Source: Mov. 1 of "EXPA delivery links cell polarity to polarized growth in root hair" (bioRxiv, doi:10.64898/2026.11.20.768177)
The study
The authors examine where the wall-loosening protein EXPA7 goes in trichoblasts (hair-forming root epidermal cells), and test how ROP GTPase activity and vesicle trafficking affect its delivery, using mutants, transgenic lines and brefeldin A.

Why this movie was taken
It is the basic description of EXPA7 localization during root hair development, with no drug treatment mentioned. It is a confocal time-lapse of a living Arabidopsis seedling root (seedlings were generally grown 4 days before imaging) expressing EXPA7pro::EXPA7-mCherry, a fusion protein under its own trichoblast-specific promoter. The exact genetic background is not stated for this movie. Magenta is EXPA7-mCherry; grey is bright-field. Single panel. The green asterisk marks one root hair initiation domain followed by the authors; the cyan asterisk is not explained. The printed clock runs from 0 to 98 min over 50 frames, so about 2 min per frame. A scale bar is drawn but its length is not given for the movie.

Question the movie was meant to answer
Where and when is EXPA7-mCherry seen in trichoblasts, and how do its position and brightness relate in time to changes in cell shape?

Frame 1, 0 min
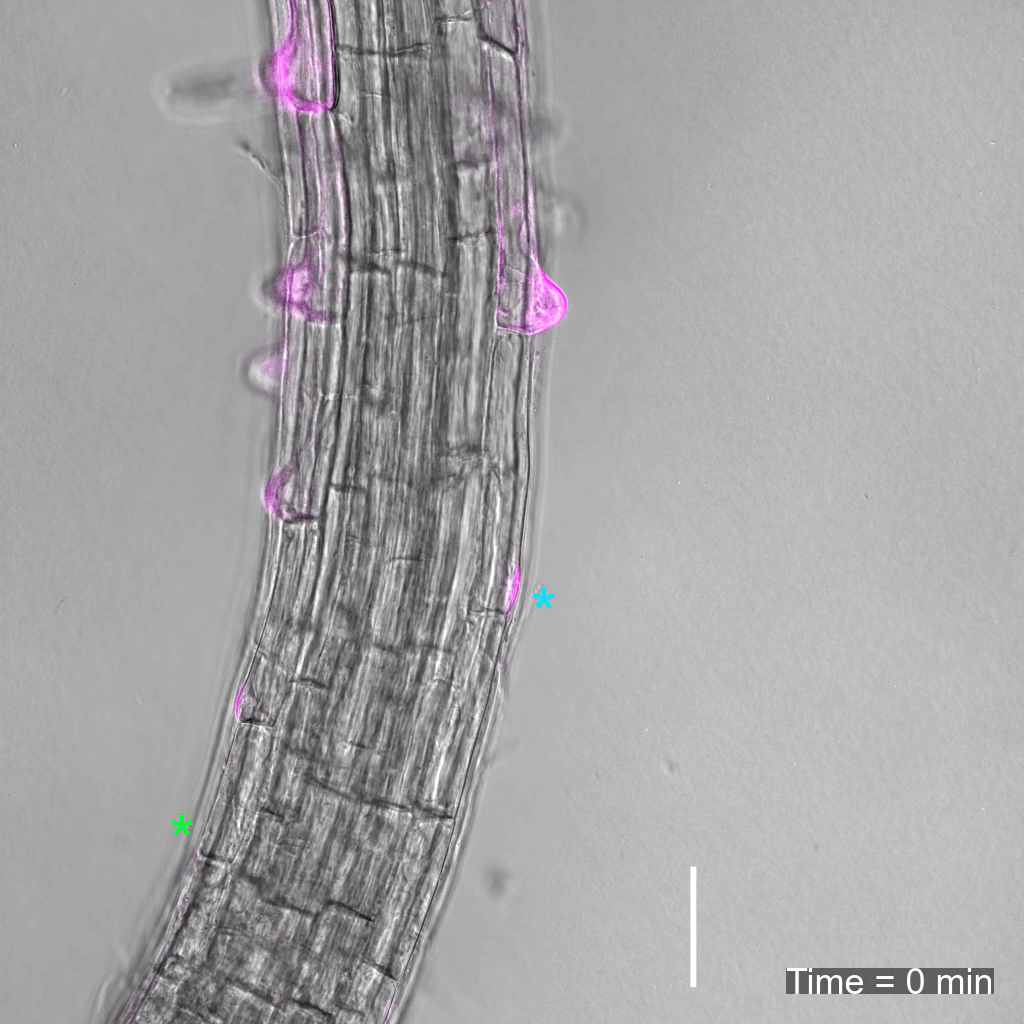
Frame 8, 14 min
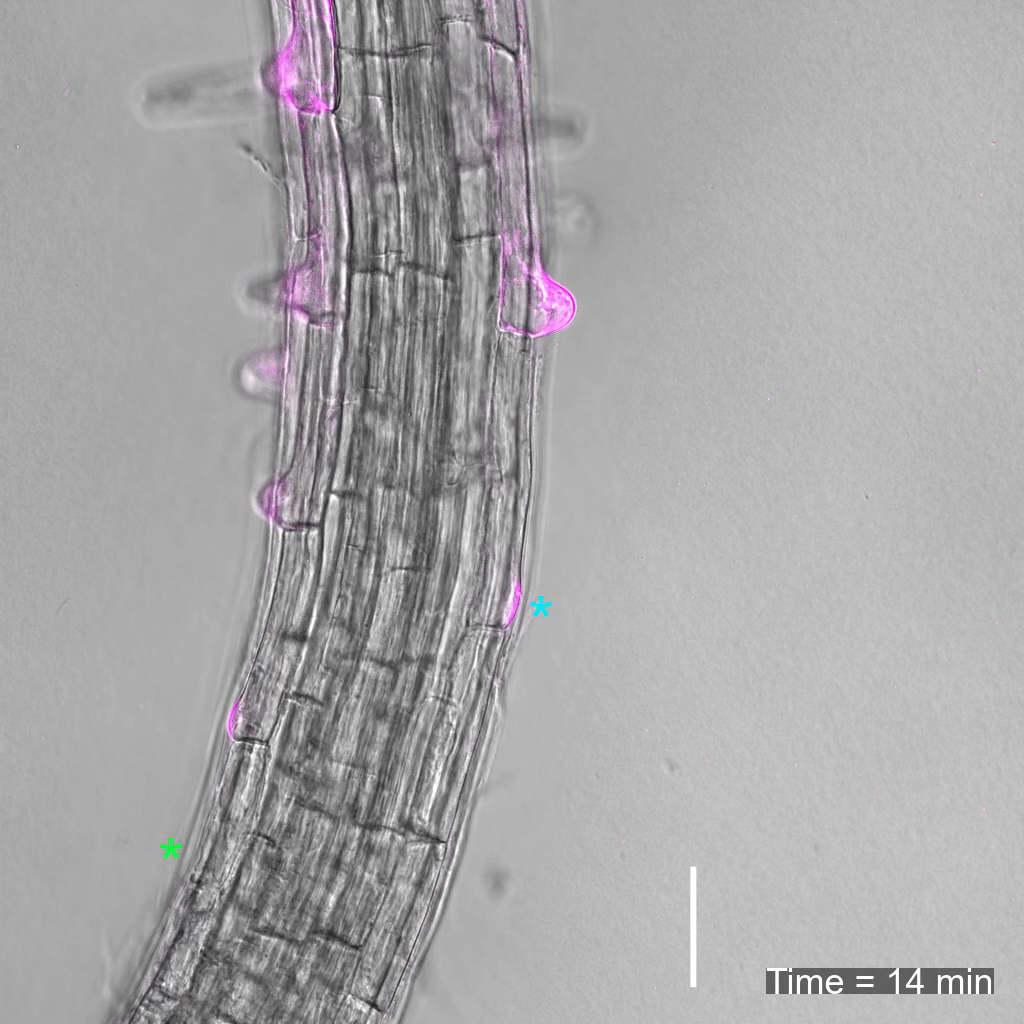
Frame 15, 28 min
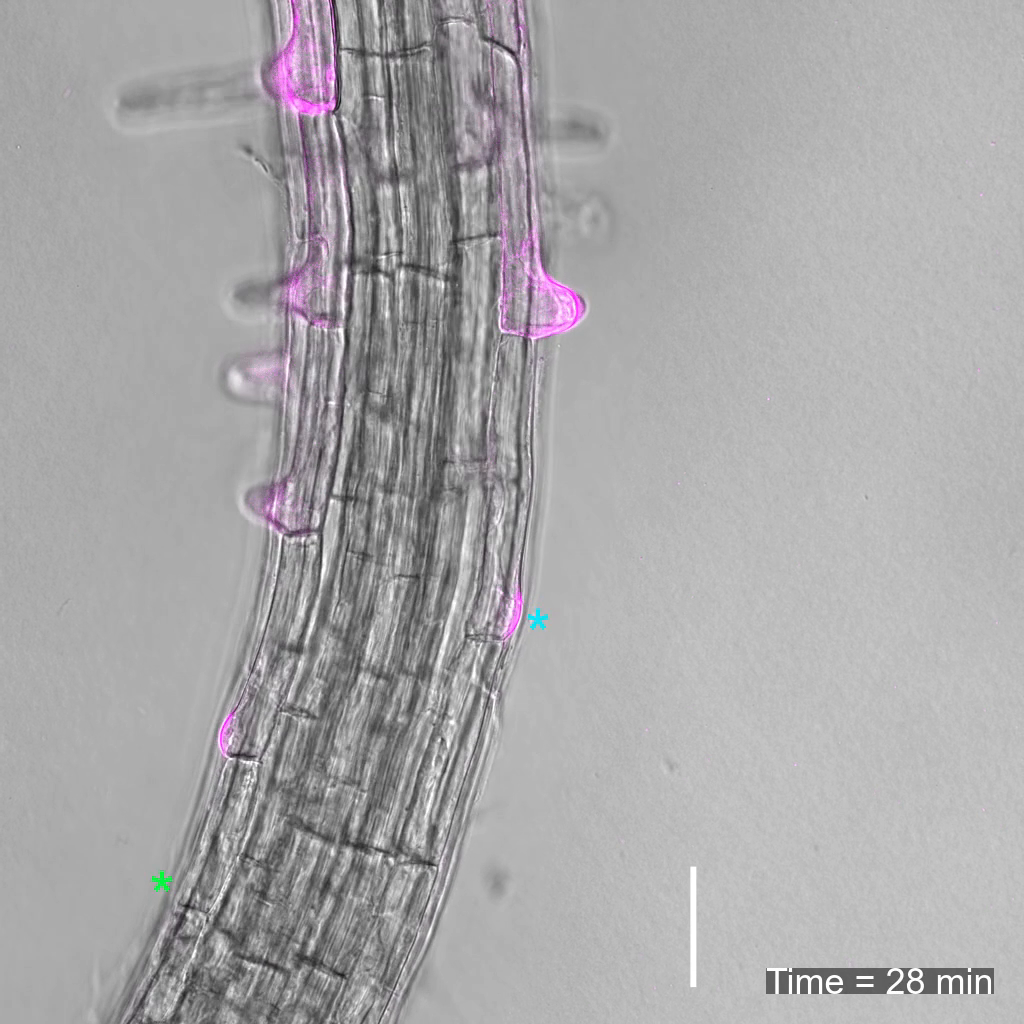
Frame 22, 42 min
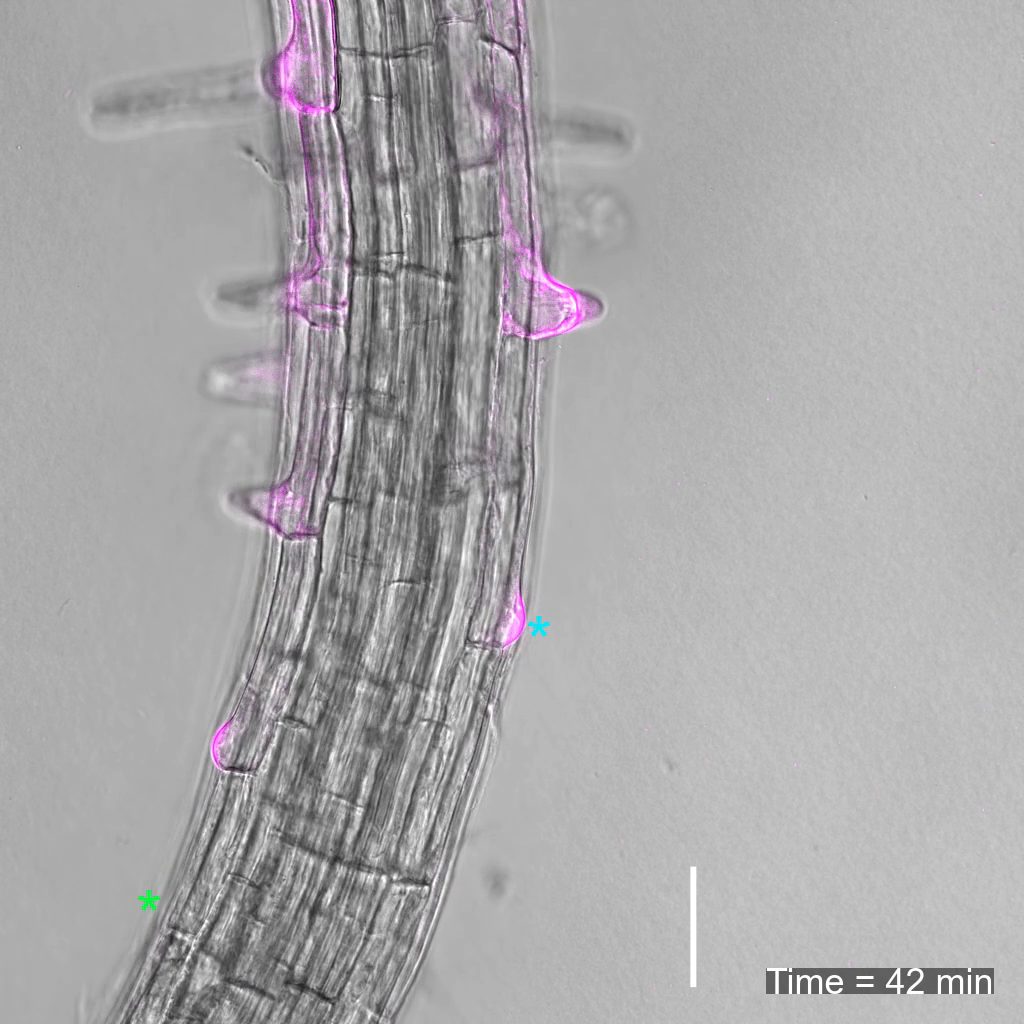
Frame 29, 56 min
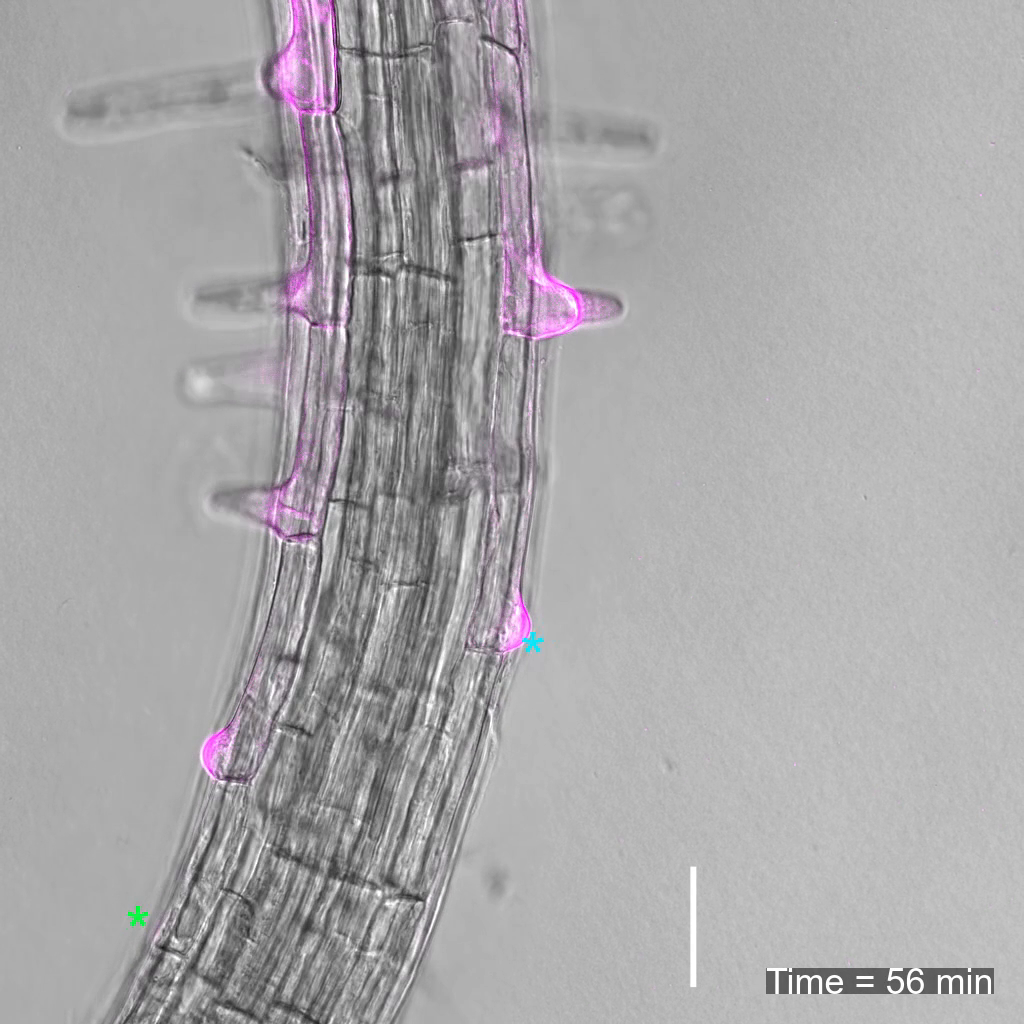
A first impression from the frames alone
Apical EXPA7 fades at the dome-to-tapered-hair switch in several cells, including one that starts out of focus. Seen: domes carry EXPA7 across the whole apex. As each tapers, the shaft and tip become mostly grey while the base stays labelled. A left-flank hair does this by about 30-45 min, the leading hair after about 28 min and the green-marked cell's neighbour at 84-98 min. A left-flank bulge that is already blurred at 0 min shows a faint label, and its later shaft is nearly unlabelled beyond the base. Inference: the repeat at one shape stage makes a purely accidental loss of focus less likely. EXPA7 may serve the bulge wall, with apical delivery reduced or diluted in tip growth and other wall looseners taking over. Every shaft concerned is blurred, so focus is not excluded, and the blurred hair could have tilted further away.

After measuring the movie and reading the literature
Root hair tips probably fade by leaving focus
A wall-loosening protein seems to vanish from root hair tips as they elongate, most likely because the hairs grow out of the single imaged slice, since the paper's own image stack of another root shows elongating tips that still carry the protein.

Two limits come first. The deciding test, volume imaging of a hair through the switch to tip growth, cannot be run here. And one test came out against a pure focus account: at equal bright-field sharpness, tapered hairs carry less label than bulges in both hairs that could be compared.

A root hair starts as a dome on a trichoblast and becomes a tube growing at its tip. The first reader saw EXPA7-mCherry cover domes and vanish from shafts and tips, and suggested that apical delivery is reduced or diluted. The loss is seen in 4 of 4 hairs named. In the leading hair tip signal falls from 220 at 16 min to 6 at 96 min; the others fade in their own time.

The leading hair shows the likely reason. From 22-24 min its labelled dome outline stays as a sharp closed arc at 46-51 px while a blurred tip moves on to 142 px. A growing hair has no cross wall, so the focal plane must be cutting the bulge's flank while the shaft leaves the slice. This sign is clear in 1 of 3 tracked fading hairs. The left hair shows only a stationary label front at its base, and the neighbour of the green-marked cell shows neither. All 3 blur as they fade. The one hair that stays sharp, the cyan-marked one, keeps its apical label, slipping from about 100 to 80 by 55 px, but it is a cone, not yet a tube. Repetition across cells is expected from geometry, because any hair off the plane leaves it as it lengthens.

The paper argues against withdrawal of EXPA7 from tips. Fig. 2A projects a z-stack of the same reporter: about 6 of 10 tubular hairs have a brighter tip by eye, and the other 4 are dim but labelled. The text states enrichment at the apices of bulges and elongating hairs. Fig. 1 uses this movie only for the earliest stage.

So near-complete apical loss is probably an effect of optical sectioning (about 75%). A partial real fall is left open: domes and basal collars look brighter than tubular tips in Fig. 2A, and the matched-sharpness test points the same way. Bright-field sharpness is a poor gauge of depth and Fig. 2A is one saturated projection, so its cause, dilution or delivery, is untested. The claim covers these hairs of one root. The cited PNAS paper could not be opened.

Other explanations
1. Real but partial fall from dome to tube (dilution by fast wall addition, or less delivery): about 40% as a contributor, 18% as the main cause. For: lower label at matched sharpness in 2 of 2 hairs that could be compared; cyan apex slips from about 100 to 80 while sharp; domes and basal collars brighter than tubular tips in Fig. 2A. Against: no volume measurement; bright-field sharpness is a poor depth gauge; Fig. 2A is saturated and projects thick domes.

2. Near-complete stop of apical EXPA7, with other looseners taking over: about 4%. For: near-zero late values; 4 of about 10 tubes without a cap. Against: about 6 of 10 tubes with brighter tips; authors' statement of apical enrichment in elongating hairs.

3. Bleaching: about 2%. For: leading-hair arc 210 falling to 113. Against: it returns to 143 and whole-frame magenta rises from 1.06 to 2.75.

4. Quenching of mCherry at the tip: about 1%. Against: tips fluoresce in Fig. 2A.

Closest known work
Nearest opened: the source preprint, same reporter, which states and shows apical label in elongating hairs. Left as new: only the unmeasured possibility of a partial fall at the switch.
Its ref. 30 (Zhou et al., PNAS 2026), cited for the same point, was not found in the open collection and not opened.
PMC13020659 (opened): Lotus EXPA1-YFP enriched at the infection chamber wall, barely detectable along the infection thread wall. Same: an alpha-expansin unevenly placed in a root hair. Differs: species, gene, symbiosis.
PMC3933966 (Lin et al. 2011): not available; its title, seen in a check, says EXPA7 is required for root hair elongation.
PMC5052636 (not opened; abstract): maize rth6, a cellulose synthase-like D enzyme controlling the bulge-to-tip-growth switch; same step, no expansin.

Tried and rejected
Bleaching, duplicated frames and background drift were checked. First kymographs used fixed rows that missed two cells and were replaced. The label-sharpness correlation was not taken as proof because length is collinear. A matched-sharpness test, run to see whether blur alone explains the loss, came out against that. A closed arc was sought in the other tracked fading hairs and not found. Fig. 2A could be read only by eye (no figure pixels in the sandbox).

